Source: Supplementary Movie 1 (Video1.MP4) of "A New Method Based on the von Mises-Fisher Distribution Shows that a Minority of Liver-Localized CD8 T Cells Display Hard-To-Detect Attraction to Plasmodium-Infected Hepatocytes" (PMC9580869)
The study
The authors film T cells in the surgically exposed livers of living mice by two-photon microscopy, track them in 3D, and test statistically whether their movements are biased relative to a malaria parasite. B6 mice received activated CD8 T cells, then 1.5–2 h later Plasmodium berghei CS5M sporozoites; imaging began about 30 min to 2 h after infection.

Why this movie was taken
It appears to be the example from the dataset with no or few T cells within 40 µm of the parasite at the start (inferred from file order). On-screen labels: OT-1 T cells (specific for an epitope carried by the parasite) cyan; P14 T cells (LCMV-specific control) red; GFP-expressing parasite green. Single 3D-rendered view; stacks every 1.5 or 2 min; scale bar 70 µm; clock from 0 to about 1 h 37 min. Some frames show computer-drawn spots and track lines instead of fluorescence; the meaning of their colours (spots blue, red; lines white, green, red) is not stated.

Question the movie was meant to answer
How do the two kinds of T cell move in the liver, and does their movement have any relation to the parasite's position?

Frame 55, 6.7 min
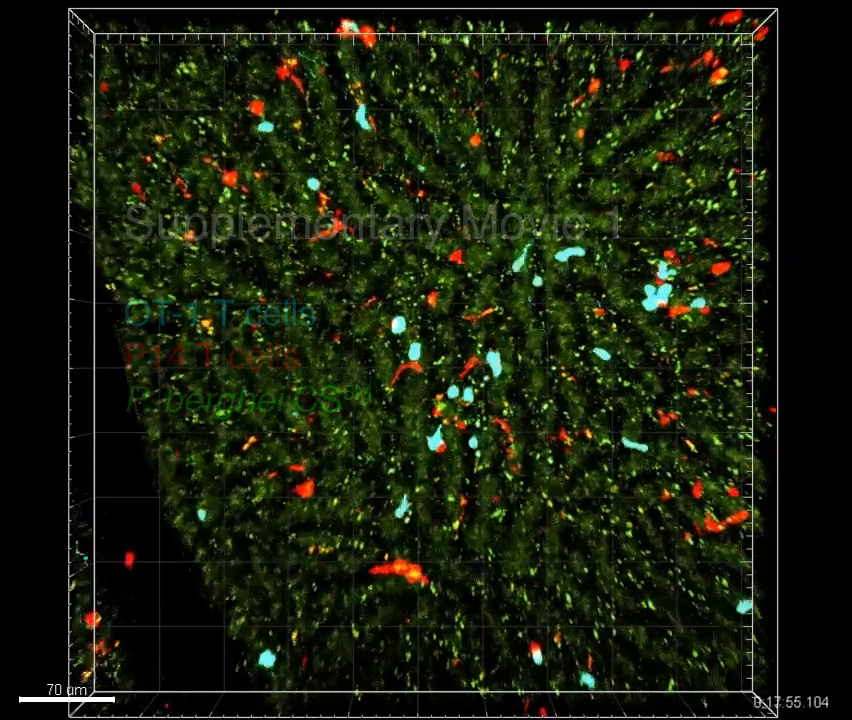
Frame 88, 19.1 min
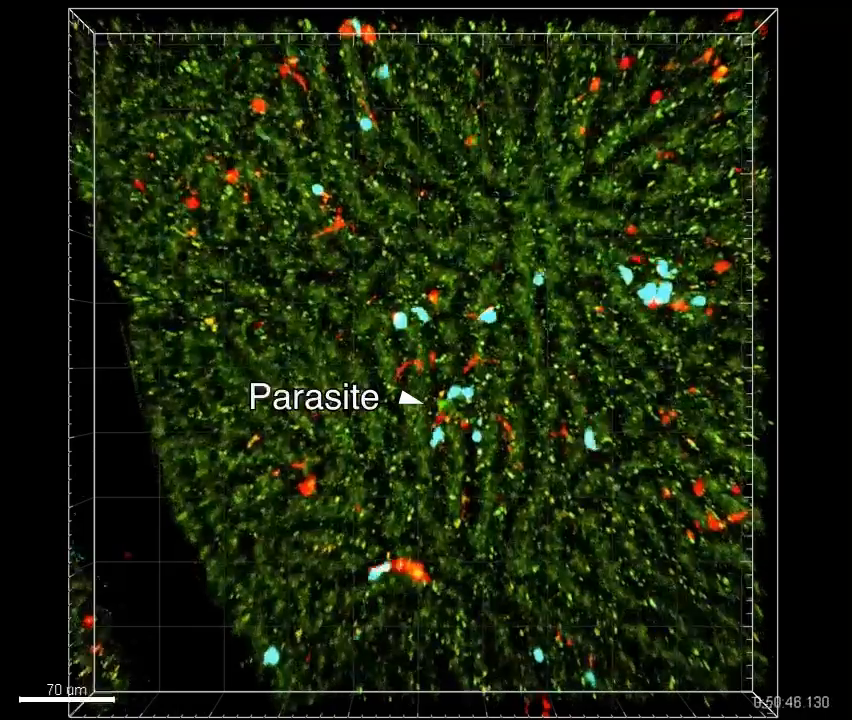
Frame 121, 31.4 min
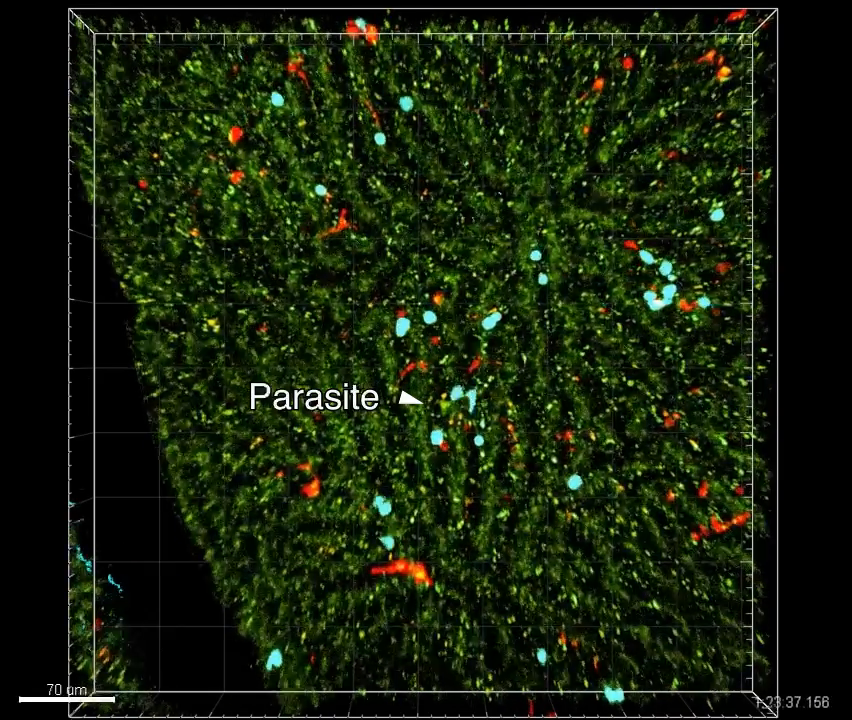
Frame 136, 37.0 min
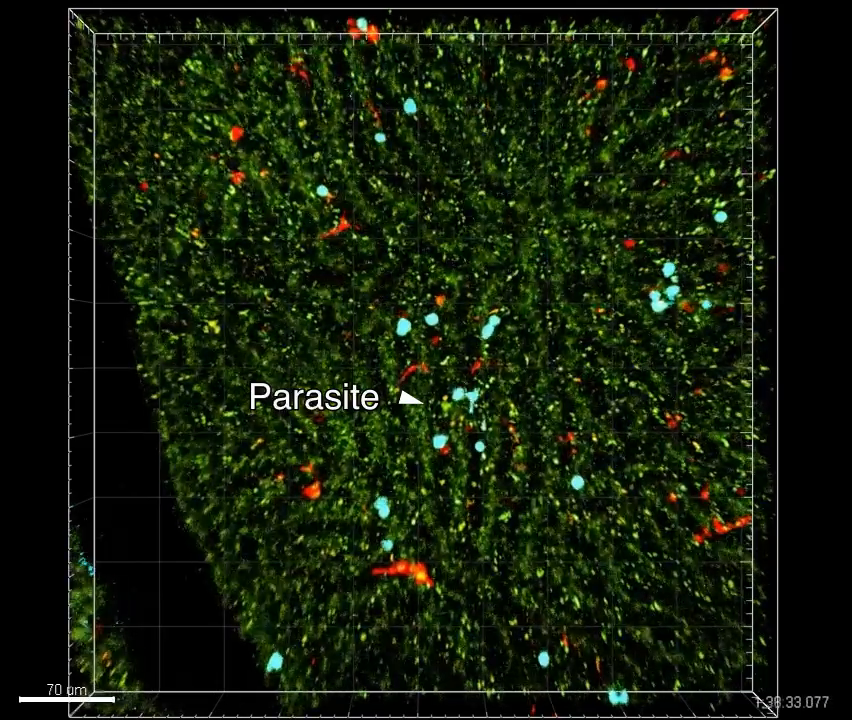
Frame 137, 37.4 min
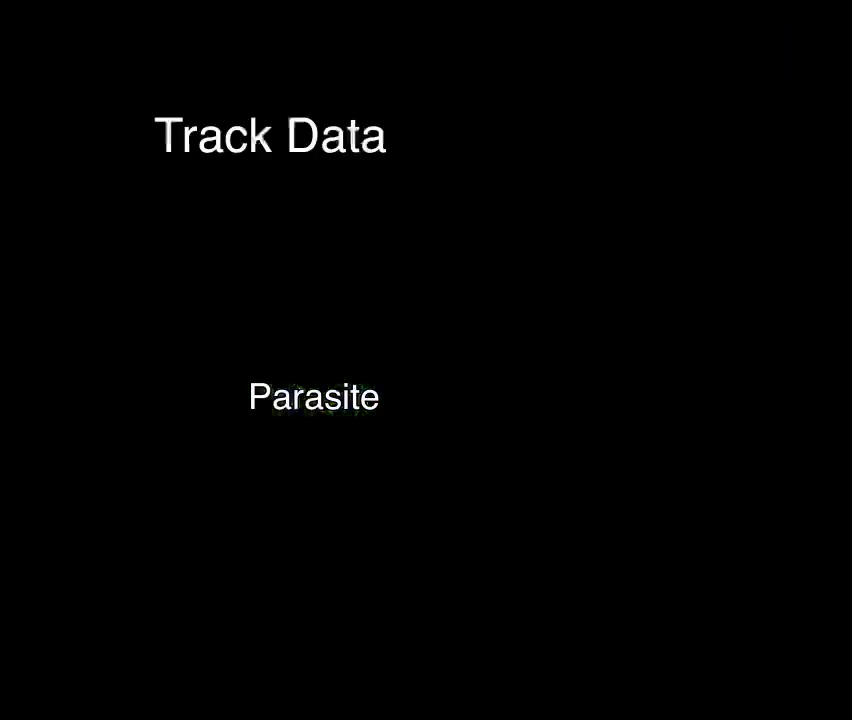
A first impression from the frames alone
OT-1 cells repeatedly park, meet or turn round at immobile branched bodies that may be resident macrophages. Seen: one OT-1 cell comes up to the arc-shaped body, stays there for tens of clock minutes, then backs off. Two OT-1 cells crawling from opposite directions stop on the orange elongated body and stay to the end. The tailed OT-1 cell reaches the large body, crawls along it and turns back. These bodies keep their shape and place throughout, unlike crawling T cells. Established: Kupffer cells sit inside sinusoids, are autofluorescent, and can take up labelled debris. Inference: the bodies may be resident phagocytes that act as docking or turning points, by adhesion, antigen display or narrowing the vessel. This would set where T cells stop independently of the parasite. Overlap in projection is the main doubt.

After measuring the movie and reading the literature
No clear sign that bodies stop T cells
In one filmed mouse liver, a few T cells do pause or turn where their image overlaps fixed red bodies, but 20 of 26 long-term parking sites lie away from elongated bodies and pausing is not measurably commoner beside them, so whether these unidentified bodies hold T cells is unproven.

Activated CD8 T cells crawl inside liver sinusoids and often pause. The first reader proposed that three immobile red bodies, perhaps resident macrophages, make OT-1 cells stop, meet or turn. Two tests the claim needs, 3D distance and macrophage labelling, cannot be run here; the third, stopping near versus away, I ran in projection, and it does not support the claim.

The episodes are seen in four cells. One stays by the arc for about 36 minutes and backs off; two meet at the orange body and remain; one slides along the large body and leaves. Details matter. The arc cell then parks even longer, about 47 minutes, some 35 um away. The orange pair touch each other as they touch the body, which fades by more than half. The tailed cell leaves by a path beside its way in, as at a junction (inference). A second cell overlaps the large body, vanishes for frames 108-113, and a cell reappears above.

The bodies were picked from 36 long-lasting red objects, and 74% of six-minute windows are pauses anyway. The stopped fraction is only 0.03 higher near elongated bodies (p about 0.45); masks planted on parking sites give 0.24 (p=0.021), so a modest effect could escape. Of 4 motile track pieces coming within 8 um, 3 stop no more there than elsewhere. Of 5 sharply turning tracks, 1 turns at an elongated body and another 11 um away.

Some results favour the first reader. Six of 26 parking sites lie within 8 um of an elongated body, 2.4 expected (p=0.021), though not at 6 or 10 um (p=0.56, 0.07). All positions, not just stops, lie closer to red bodies (p=0.011), as shared vessel space would give. Movie 2 shows no enrichment at 10 um, but few windows, and slightly more stopping near at 15 um (p=0.32).

The bodies' identity is untested: colour does not separate them from P14 cells, and unspotted status is weak because real OT-1 cells are unspotted too. Rendering carries no depth.

Figures 1, 2, 3 and 6 and supplement page 3 do not report the bodies; S1B shows the large one uncommented. Contacts with labelled Kupffer cells are published in Leishmania granulomas (PMC2837408).

Verdict: the episodes are partly confirmed in one movie; a docking or turning effect is not supported (about 65% for chance or shared vessels, 10% for holding).

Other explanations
1. Bodies are Kupffer cells or other phagocytes that hold OT-1 cells: ~10%. For: elongated fixed shape (24 and 46 um); closeness of parking sites. Against: no excess stopped fraction. The macrophage identity alone, without holding, is plausible but untested: 6 of 33 persistent red objects in the a check mask ever carry an author P14 spot, not the arc or large body, but obvious OT-1 cells are unspotted too and red/green ratio does not separate spotted from unspotted. Settled or dead P14 cells, clumps and autofluorescence remain. 2. Real crowding of T cells in vessel stretches that also hold red bodies, beyond chance but without holding: ~20%; fits closeness of all positions, not only stops. 3. At the orange body, the 2 cells stop because they meet each other: cannot be separated. 4. Drift or video artefact: rejected (~5% left) since bodies stay put while cells move; fading may be bleaching or focus.

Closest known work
Nearest: PMC2837408 (opened in passages): two-photon imaging of OT-I cells and bead-labelled Kupffer cells in Leishmania granulomas; frequent contacts whose number and duration did not depend on antigen, lengthened with infected Kupffer cells. Same: OT-I cells, liver, fixed phagocytes. Differs: labelled phagocytes, granulomas, days 14-21. PMC7527534 (opened in passages): review; effector CD8 cells dock on platelets then crawl sinusoids, OT-II cells arrest on antigen-loaded Kupffer cells for hours. PMC3743839 (opened in passages): transferred CD8 T cells in Plasmodium-infected liver mostly below 2 um/min (64-76%); Kupffer recognition only speculated. PMC7797696, PMC5585239: search openings only. Left as new: nothing established; only untested closeness to unidentified bodies in one movie.

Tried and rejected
Whole-field shifts, local 25-70 um shifts and a parking-site count: closeness appears, extra stopping does not. Red/green ratio: no separation. Author spots as identity test: weak. Depth from overlap: I first thought the second cell was hidden behind the large body; rendering has no depth order, so leaving the imaged depth is more likely (inference). Near/far turn angles: the excess near is one cell. Tracks 1-9 and 11-13 were excluded as title-text artefacts; tracks 10-43 include broken pieces, so counts are of pieces or sites, not certain cells.

